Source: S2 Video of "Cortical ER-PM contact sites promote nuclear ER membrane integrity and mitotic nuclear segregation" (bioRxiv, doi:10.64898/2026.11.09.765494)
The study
The authors use budding yeast (Saccharomyces cerevisiae) to ask whether the sites where cortical ER is tethered to the plasma membrane matter for the nuclear envelope and nuclear division. They compare wild type (WT) with Δ-s-tether cells, which lack seven ER-plasma membrane tether proteins.

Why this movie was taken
It is part of the examination of nuclear lipids. Living cells express NLS-DAG-GFP (NLS-C1a+C1b-GFP), a probe that binds the lipid diacylglycerol (DAG) and carries a nuclear localization sequence to direct it to the inner nuclear membrane. Bright grey signal is this probe. Left panel: WT; right panel: Δ-s-tether. Arrows mark nuclei, identified with a second nuclear probe that is not shown. Wide-field microscopy, 10 s per strain, played in real time. WT was imaged with 200 ms exposures, Δ-s-tether every 100 ms, so brightness may not be directly comparable between panels. No scale bar or clock is shown.

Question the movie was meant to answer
Where is the DAG probe in and around the nucleus in each strain, and does its distribution change over seconds?

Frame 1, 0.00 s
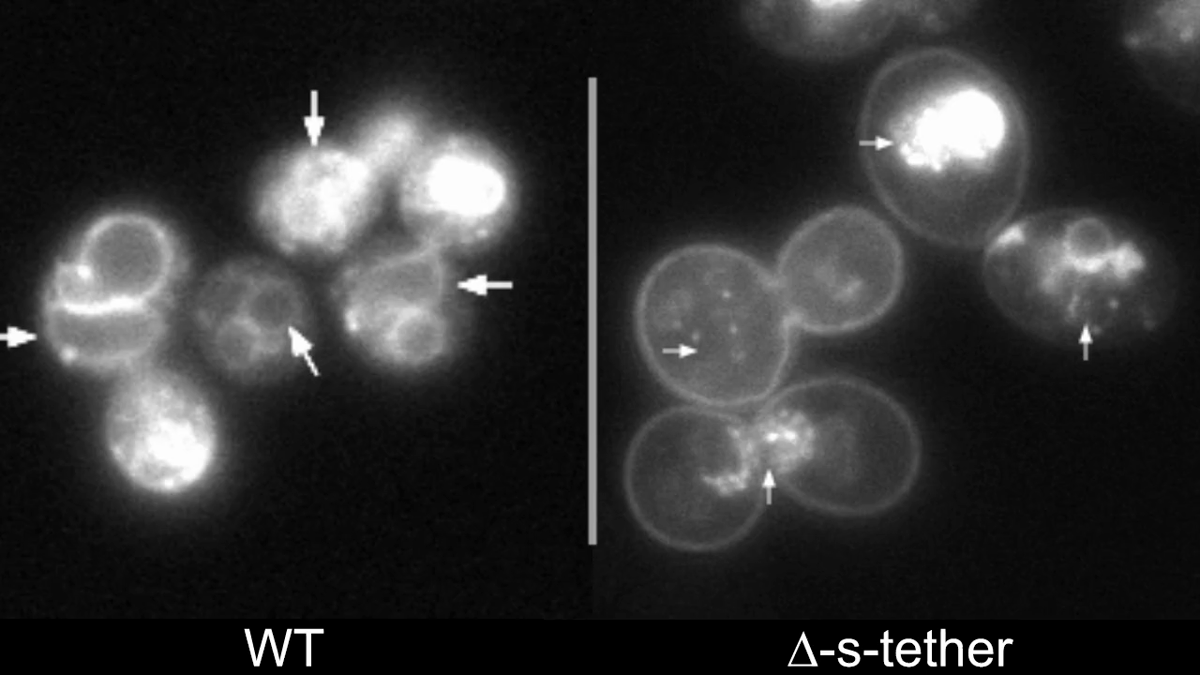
In these budding yeast cells, diacylglycerol (DAG) sits at a branch point of lipid synthesis. From other work, lipin (Pah1) makes it from phosphatidic acid at the nuclear envelope and ER, and it is then turned into storage fat or phospholipid, or converted back by the kinase Dgk1. The nuclear envelope is continuous with the cortical ER, so losing its plasma membrane tethers could disturb lipid supply as far away as the nucleus; Δ-s-tether cells have a two-fold higher whole-cell DAG to phosphatidic acid ratio [PMC5983861]. In wild type, a probe of this design marks the inner nuclear membrane, and binds the vacuole instead when nuclear import fails [PMC6371920].

At the start, WT cells hold much of the probe on smooth membranes. Faint rims bound several arrowed nuclei; the brighter unarrowed rings are probably vacuoles, and the bright band in the leftmost cell may be where nucleus and vacuole touch. A few small dots sit beside these membranes, and the brightest cells are nearly filled with signal, so expression probably varies.

In Δ-s-tether cells, the probe marks a thin cell outline, likely plasma membrane, and gathers in small puncta at arrowed nuclei, densest near the junction between two cells. The rightmost cell also has a bright irregular cluster and a ring set away from its arrow. Puncta could be DAG-rich bodies such as nuclear lipid droplets, or probe aggregates.

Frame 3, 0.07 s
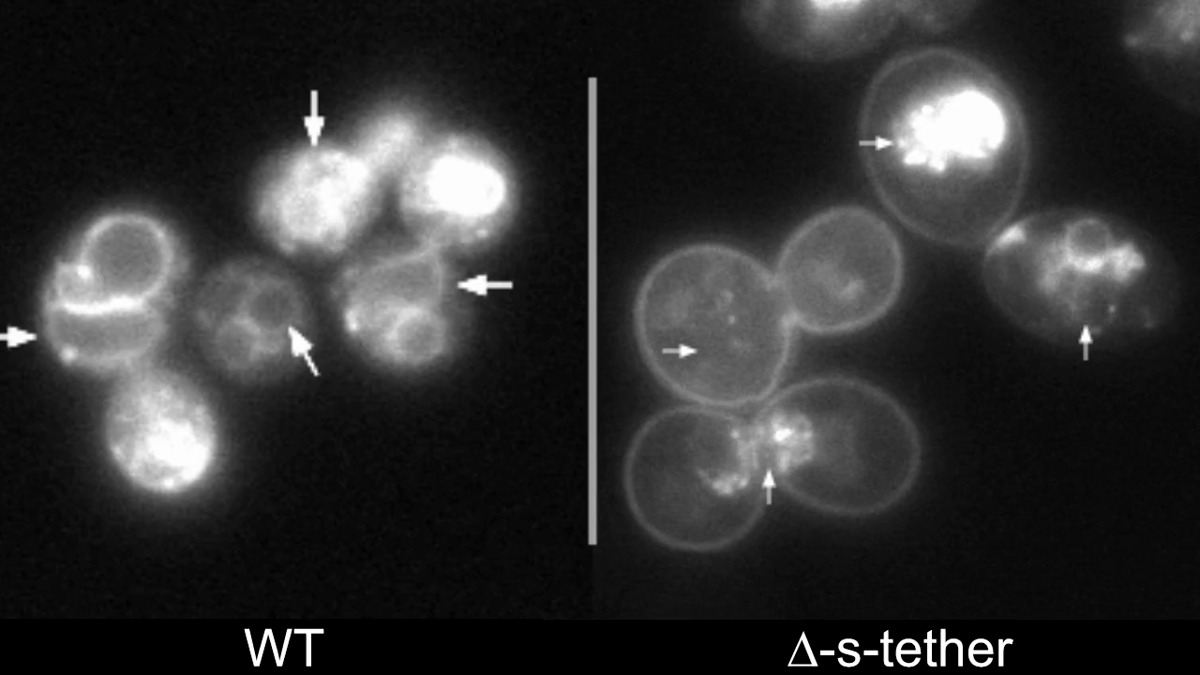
In Δ-s-tether cells, the probe-bearing puncta at arrowed nuclei are mobile on a sub-second scale, while the cell outlines stay put. In the cell with the arrowed, sparsely dotted nucleus, the punctum just above the arrow tip is no longer visible, and others have shifted by a small fraction of a cell width or faded. At the nucleus near the cell junction, two separate bright spots have given way to one compact patch. Small dots at the rightmost cell's arrow have also rearranged, yet that cell's larger irregular cluster and ring keep their shape, so mobility belongs to the puncta at the nuclei and not to every probe-bearing structure. This is probably small bodies or flexible membrane moving through the focal plane; a lost spot need not mean lost DAG, and the patch could be overlap rather than fusion. Such speed makes lipid synthesis or turnover an unlikely cause, although mobile probe aggregates remain possible.

WT membranes look unchanged, but this interval is shorter than the 200 ms WT exposure, so it cannot yet show that they are more stable.

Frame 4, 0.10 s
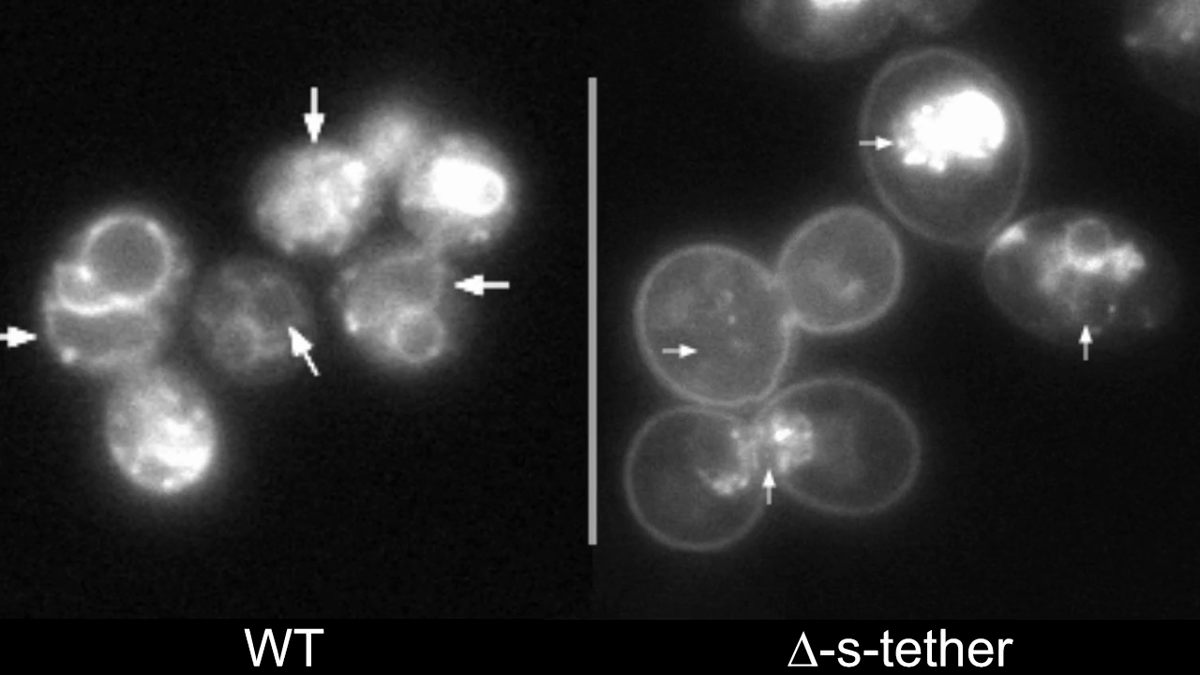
WT membranes carrying the DAG probe also shift on a sub-second scale, and they stay continuous as they do so. In the leftmost cell, the bright band between the arrowed nucleus and the neighbouring round compartment has gone from nearly straight to gently kinked, with its brightest part moved along it, while the compartment keeps its ring. The dim central cell's arrowed nucleus has a less distinct edge, whereas the small ring beside the right-hand arrowed nucleus is clearer. Membrane flexing, or organelles shifting through the focal plane, probably explains this better than DAG being made or consumed so quickly.

This resolves the earlier uncertainty: WT is not static, so motion alone does not separate the strains. The difference so far is organization, with mainly continuous membranes and a few dots in WT versus many puncta at arrowed nuclei in Δ-s-tether. The Δ-s-tether structures look unchanged, but the interval is shorter than their 100 ms sampling, so this is not evidence of a pause.

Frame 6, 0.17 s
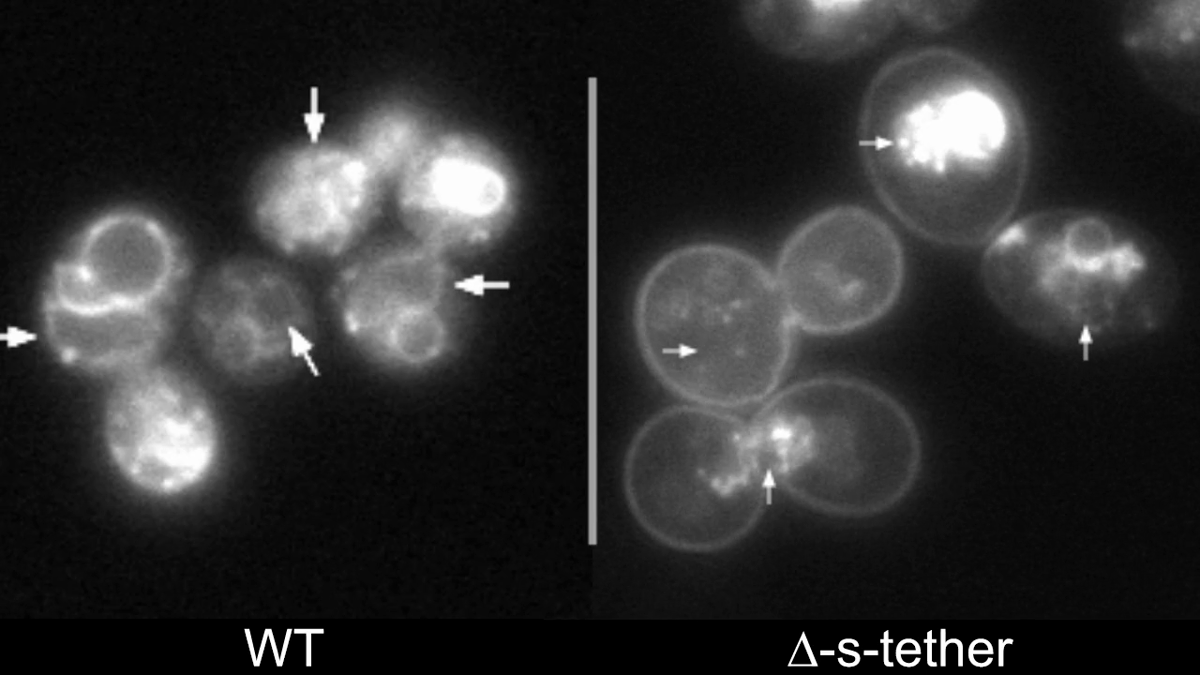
Δ-s-tether cells keep reshuffling their DAG-probe structures, but each set stays in its own neighbourhood. In the sparsely dotted cell, the small group of puncta has rearranged from a loose column into a broader cluster, without scattering through the cytoplasm. In the brightest cell, a punctum at the arrow tip now stands apart from the main mass, whose knobbly lower edge has changed shape. The patch at the cell junction has also altered its outline while staying beside the arrowed nucleus.

Rapid movement with little net travel probably means these bodies are attached to, or confined by, nuclear or ER membranes. Crowded cytoplasm could hold free aggregates in place just as well over so short a time, and small focal shifts may contribute. The steady cell outlines and the bright patch at the edge of the rightmost cell argue against whole-cell drift.

WT looks unchanged, but this interval is shorter than its 200 ms exposure.

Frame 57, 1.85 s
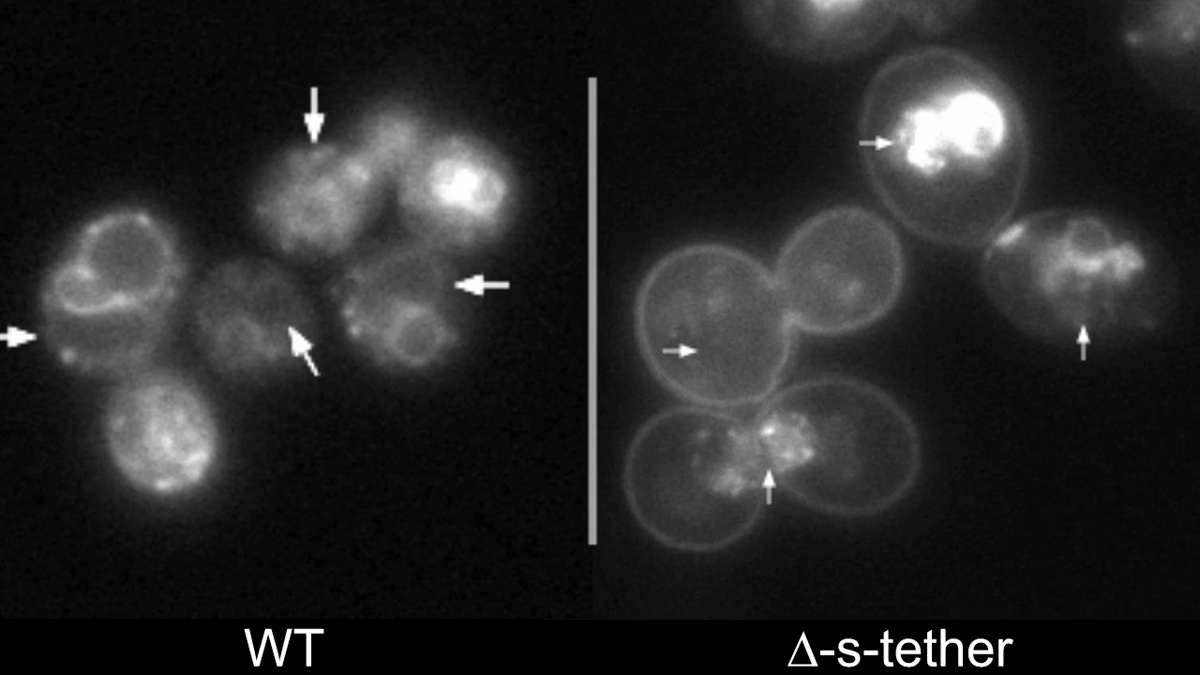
Over nearly two seconds, the Δ-s-tether puncta wander through rounded, nucleus-sized areas and stay inside them. In the granular mass at the cell junction, granules cover about half the area in any one exposure, but between them visit nearly all of it within a second, so they probably move freely inside a boundary, or over a rounded surface, rather than being fixed at set sites. A second group in the adjoining cell circles a dark core, and the two groups meet where the cells join; they may be two lobes of one nucleus stretched through the bud neck, though two neighbouring nuclei could look alike. The sparse puncta come in and out of view, consistent with movement through focus, and the rightmost cell's dots keep moving near its arrow while its irregular cluster holds its shape.

In WT, the leftmost cell keeps its ring and band and the right-hand cell its small round compartment. WT signal falls by roughly 25 to 45%, in dim and bright cells alike, against about 7 to 17% in the mutant. This probably reflects photobleaching, heavier under the longer WT exposures, rather than coordinated DAG consumption. The central nucleus now shows mainly as a darker area with little rim, so bleaching or defocus could hide any remaining envelope signal.

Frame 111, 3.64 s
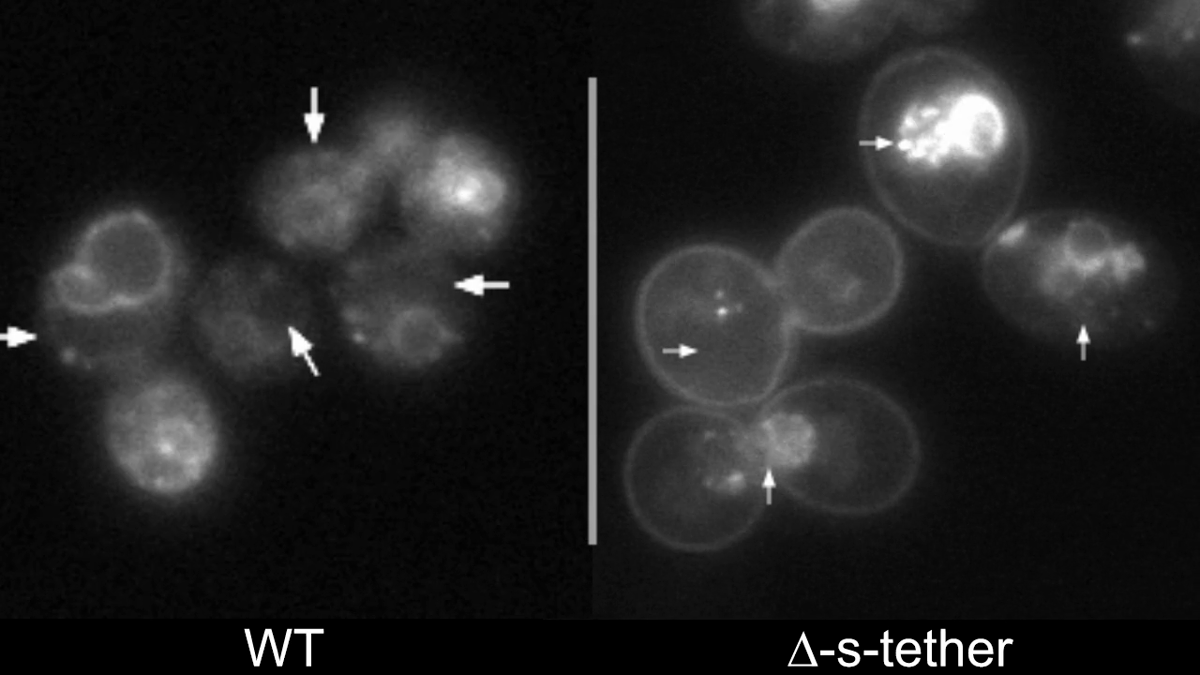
In the brightest Δ-s-tether cell, the DAG probe occupies two kinds of structure: a crowd of separate puncta at the arrowed nucleus and, against it, a thick-walled round compartment whose darker interior now shows. The main mass I described earlier therefore combined the two. Falling saturation probably helped reveal them, so the puncta need not have just formed. They also behave differently: the puncta reshuffle from one exposure to the next, while the compartment's wall barely changes. The rightmost cell likewise has a nearly unchanging ring and irregular cluster set apart from the small moving dots at its arrow. Such rings are probably vacuoles, which can bind this kind of probe [PMC6371920], though a nuclear-envelope lobe is possible; without the second nuclear marker I cannot tell. The junction cluster is a compact, rounded body in the same place, and the sparse puncta are in focus within their usual region, one of them especially bright.

In WT, the leftmost ring and band and the right-hand ring persist as all signal fades further, fitting continued bleaching. The faint rims that bounded arrowed nuclei at the start have mostly gone; in the leftmost cell, signal over the nucleus fell to about 37% of its starting value, against 56% over the ring cell beside it. The nuclear pool may simply be too weak to see now.

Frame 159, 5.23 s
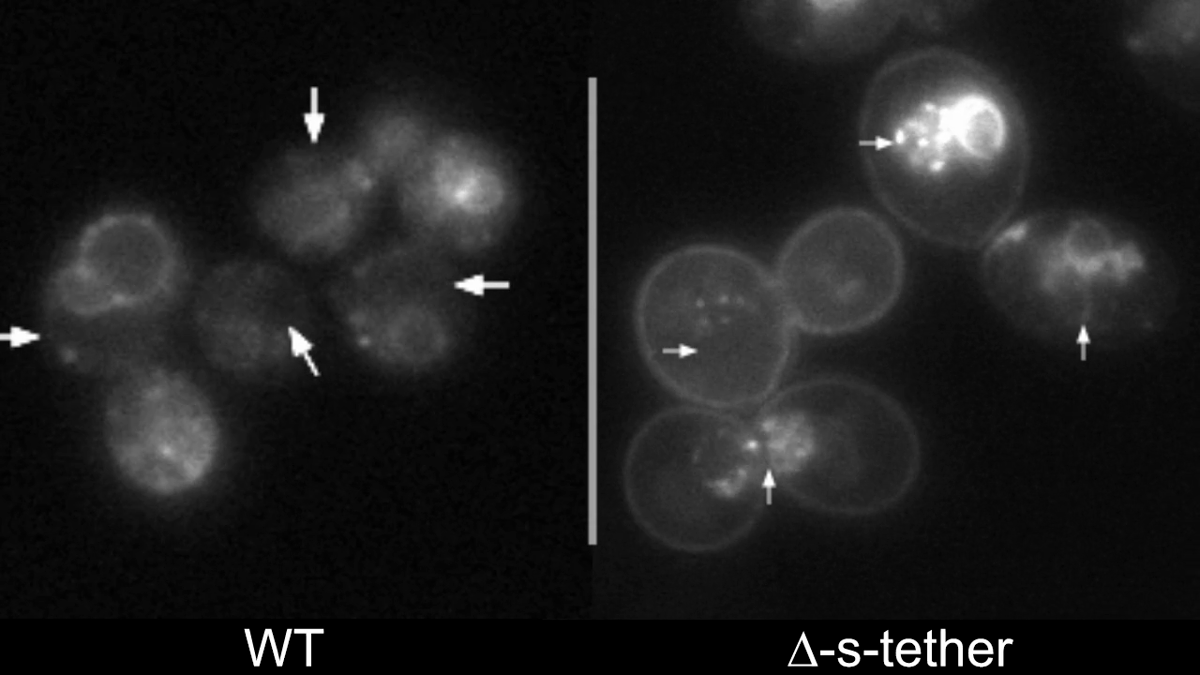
At the junction of the two Δ-s-tether cells, probe-bearing material has reached into the gap between the two groups. From about 4.2 s a bright streak led out of the granular mass toward the adjoining cell, and by now it has become a compact punctum between them. If this gap is the bud neck, bodies or a membrane strand may occupy a bridge between two lobes of a dividing nucleus; a punctum drifting across in depth could look the same. The mass itself now looks more like a group of granules. In the brightest cell, the puncta are more spread out and partly surround a dimmer area beside the thick-walled compartment, which may be a part of the nucleus they do not enter, though a chance arrangement is possible. The sparse group has more, fainter puncta in the same region, probably through movement in depth rather than new DAG.

In WT, the puncta at the edge of the upper arrowed cell stand out as the glow around them fades, and the leftmost cell's band now resolves into the touching walls of a small and a large round compartment, probably vacuole lobes. The arrowed WT nuclei still lack a clear rim, but fading and defocus could hide a weak envelope pool.

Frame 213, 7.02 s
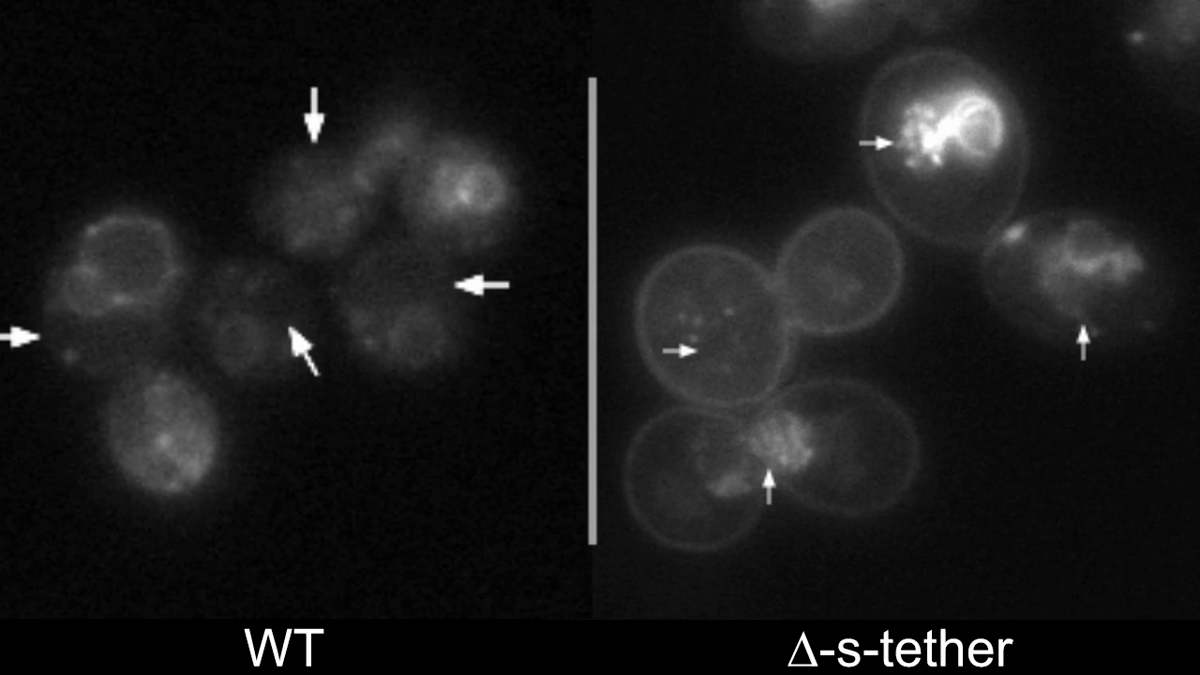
In Δ-s-tether cells, the DAG-probe structures keep changing shape within their territories, and some may be folded or tubular membrane rather than only separate bodies. The sparse group near its arrowed nucleus includes short, curved streaks just before this moment, then dots about 100 ms later. Those streaks could be thin membrane elements turning through focus, or puncta smeared by motion during an exposure. The bright punctum between the two junction groups stayed there, flickering, until about 6.6 s and then faded or merged into the compact mass, so it lingered at the gap for more than a second while the granules beside it reshuffled every 100 to 200 ms. Something there, perhaps a narrow neck, probably holds it back. In the brightest cell, the puncta have drawn closer together and seem joined to the ringed compartment, though overlap in depth could look the same.

In WT, the leftmost ring persists while its band and the right-hand cell's puncta fade with the general signal. The dim central cell keeps a faint small ring beside its arrowed area, as it has from the start. The arrowed nuclei still lack a distinct rim or large clusters.

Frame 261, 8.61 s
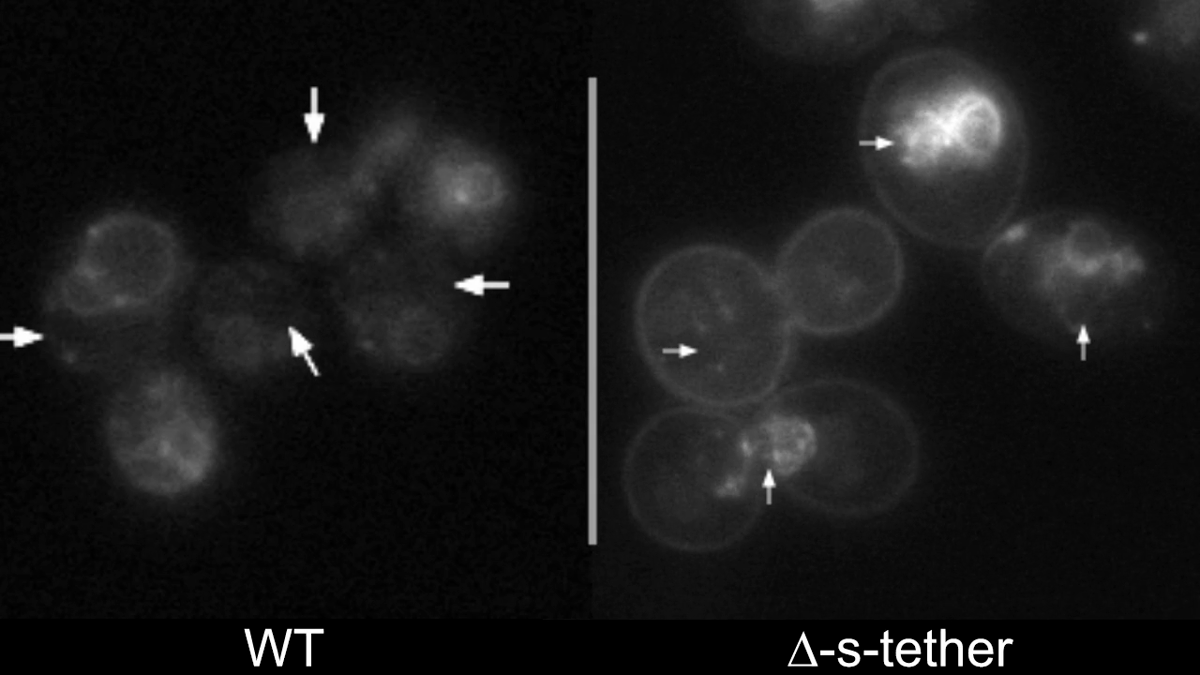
In Δ-s-tether cells, the granules at the cell junction momentarily line the edge of their rounded territory, leaving a dimmer interior where a compact mass lay before. Granules fill the same area, centre included, in neighbouring exposures, so this is probably a chance arrangement of moving bodies rather than a stable hollow organelle. A bright punctum is back in the gap toward the adjoining cell and has been visible there in most exposures since about 7.5 s, so this spot is repeatedly occupied, by the same body or a succession of them.

The sparse group again includes faint, short streaks, so elongated membrane remains possible beside motion blur; over this interval its puncta appear both above and below a rounded dark area by the arrow, as if travelling around it. That area could be the nucleolus, a vacuole pressing in, or the nucleus itself with puncta on its surface. The brightest cell's puncta have blended into a more diffuse mass still touching the ringed compartment, probably through overlap or defocus.

In WT, signal keeps fading, but the leftmost ring persists and the lowest cell resolves internal folds. The arrowed nuclei still lack large clusters, so the strain difference holds.

